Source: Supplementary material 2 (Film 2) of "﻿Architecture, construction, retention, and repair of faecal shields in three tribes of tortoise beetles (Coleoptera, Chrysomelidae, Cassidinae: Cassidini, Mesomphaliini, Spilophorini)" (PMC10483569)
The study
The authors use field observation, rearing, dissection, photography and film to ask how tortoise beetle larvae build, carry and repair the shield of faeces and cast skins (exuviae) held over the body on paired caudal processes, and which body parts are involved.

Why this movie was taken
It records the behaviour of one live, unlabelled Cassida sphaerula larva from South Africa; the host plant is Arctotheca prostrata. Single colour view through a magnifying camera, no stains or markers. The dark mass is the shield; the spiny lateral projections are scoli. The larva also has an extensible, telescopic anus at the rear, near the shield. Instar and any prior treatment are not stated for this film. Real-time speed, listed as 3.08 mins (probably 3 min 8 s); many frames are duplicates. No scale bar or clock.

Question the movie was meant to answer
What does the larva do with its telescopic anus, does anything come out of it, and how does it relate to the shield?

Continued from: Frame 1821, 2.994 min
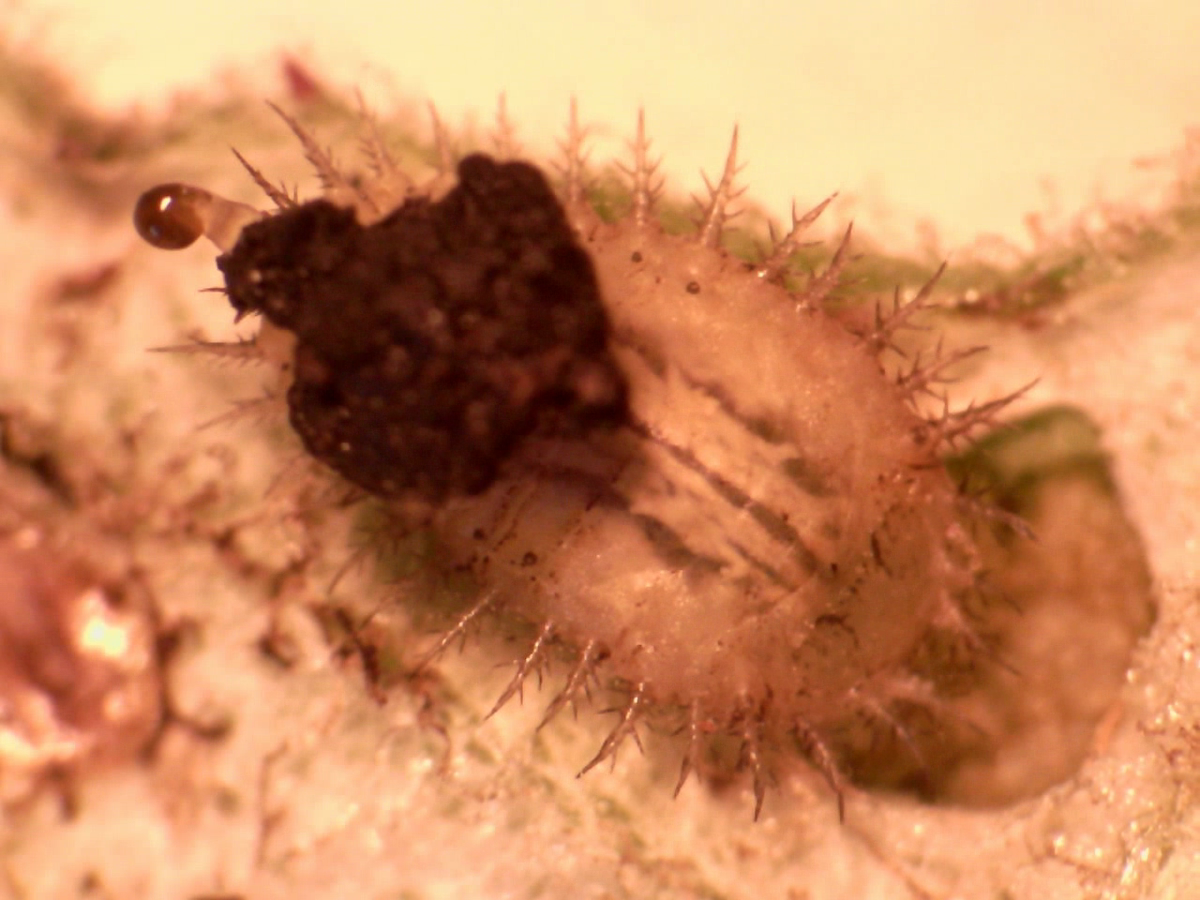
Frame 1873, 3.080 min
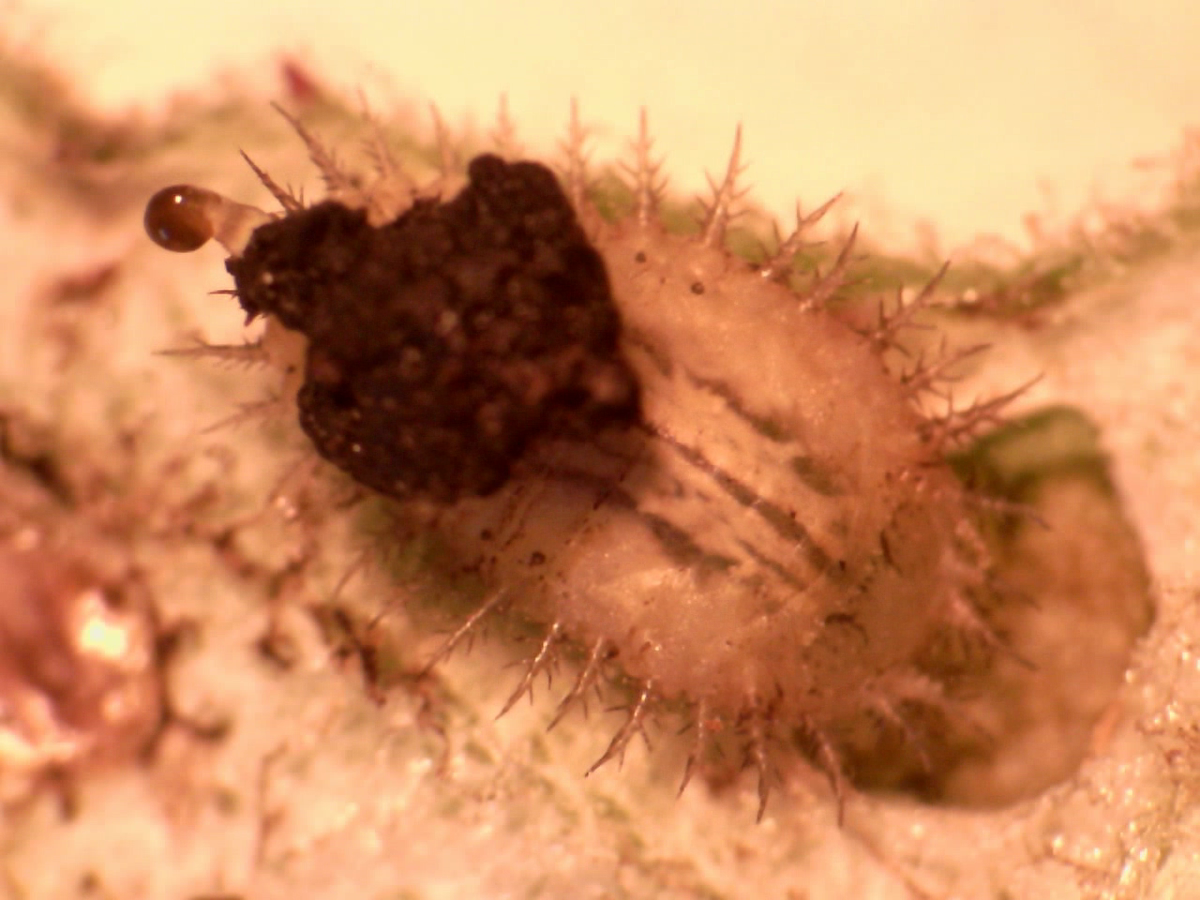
The larva starts another headward stroke with its hind body and gives up part of it before the film ends, still holding the brown bead at its anal tip. The movement is slight, about 1% of body length or less at the shield: the rear hesitates, creeps headward, then slips back in the last second. Shield and bead move together while the feeding patch stays fixed. This again fits body-wall muscles flexing the rear, with the anal tube carried along rather than aimed.

The bead keeps its size over these five seconds, nearly a minute and a half after its last growth, and brown still tapers onto the pale tube. For this bout, then, the telescopic anus expelled brown, fluid hindgut contents in pulses and held them out as one free drop, as the earlier fusion of two drops shows. Nothing visibly reached the shield, so building or repair is not shown. Defensive display, water expulsion or later deposition remain guesses.

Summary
A Cassida sphaerula larva carries a shield of packed faeces, probably on a scaffold of cast skins, above its rear. In cassidines generally, caudal processes hold the shield and a telescopic anus adds faeces to it (PMC12475907). Here the larva stayed beside one feeding patch throughout. Its anus was already extended at 0.000 min, pale and apparently empty, pointing away from the shield, and it could be followed, often blurred, until expulsion. Meanwhile the larva rocked its rear and shield slightly in the first seconds, jerked its body near 0.46 min and otherwise mostly rested. From about 1.28 min brown contents entered the tube's base, ran to the tip and emerged as a drop near 1.36 min. A second slug joined it by 1.38 min. Near 1.66 min a third formed a new drop that fused with the first, leaving one larger bead. The larva held this until 3.080 min while rocking, and its head end drew back slightly from the feeding patch. Bead and shield travelled together, probably carried by the abdominal tip. The shield gained nothing visible.

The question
The movie answers most of it. The larva holds its anus out beyond the shield's tail-side lobe, and brown fluid comes out of it in at least three slugs. The fusion of two drops into one sphere at about 1.66 min shows that the material is free liquid outside the body, not contents inside everted membrane. The bead then stays joined to the tube, clear at 2.376 min and glossy at 3.080 min. The tube lies next to the shield and moves with it, but I saw no contact, dabbing or transfer. Building and repair are therefore not shown, and the film ends before the bead's fate. Blurred stretches, such as 0.790 min, could hide small anal movements.

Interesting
The larva kept its tube out for over a minute before anything came, then expelled slugs about two and seventeen seconds apart. Extension and expulsion may be controlled separately, perhaps by blood pressure and hindgut contraction waves. I am sure of the order and the pulses but not the mechanism. Side-view filming with pressure recording could test this.

The larva held a smooth, glossy drop for about a minute and a half, unlike the granular shield. It could be wet glue or faeces, excess water, or a deterrent. I am sure it was fluid and held, but unsure of its composition or purpose. Its apparent width fell by roughly a tenth, which could be evaporation, uptake or changing focus. From about 2.76 min brown tapered onto the tube's tip, so some may have been drawn back. Collecting and analysing it, filming until it is placed or withdrawn, and offering it to ants would help.

The larva rocked before, during and after expulsion, with the largest strokes while it held the bead. Rocking might display the drop or simply be postural; confidence in a link is low. Many bouts, with and without gentle touch, should be scored at fixed focus.

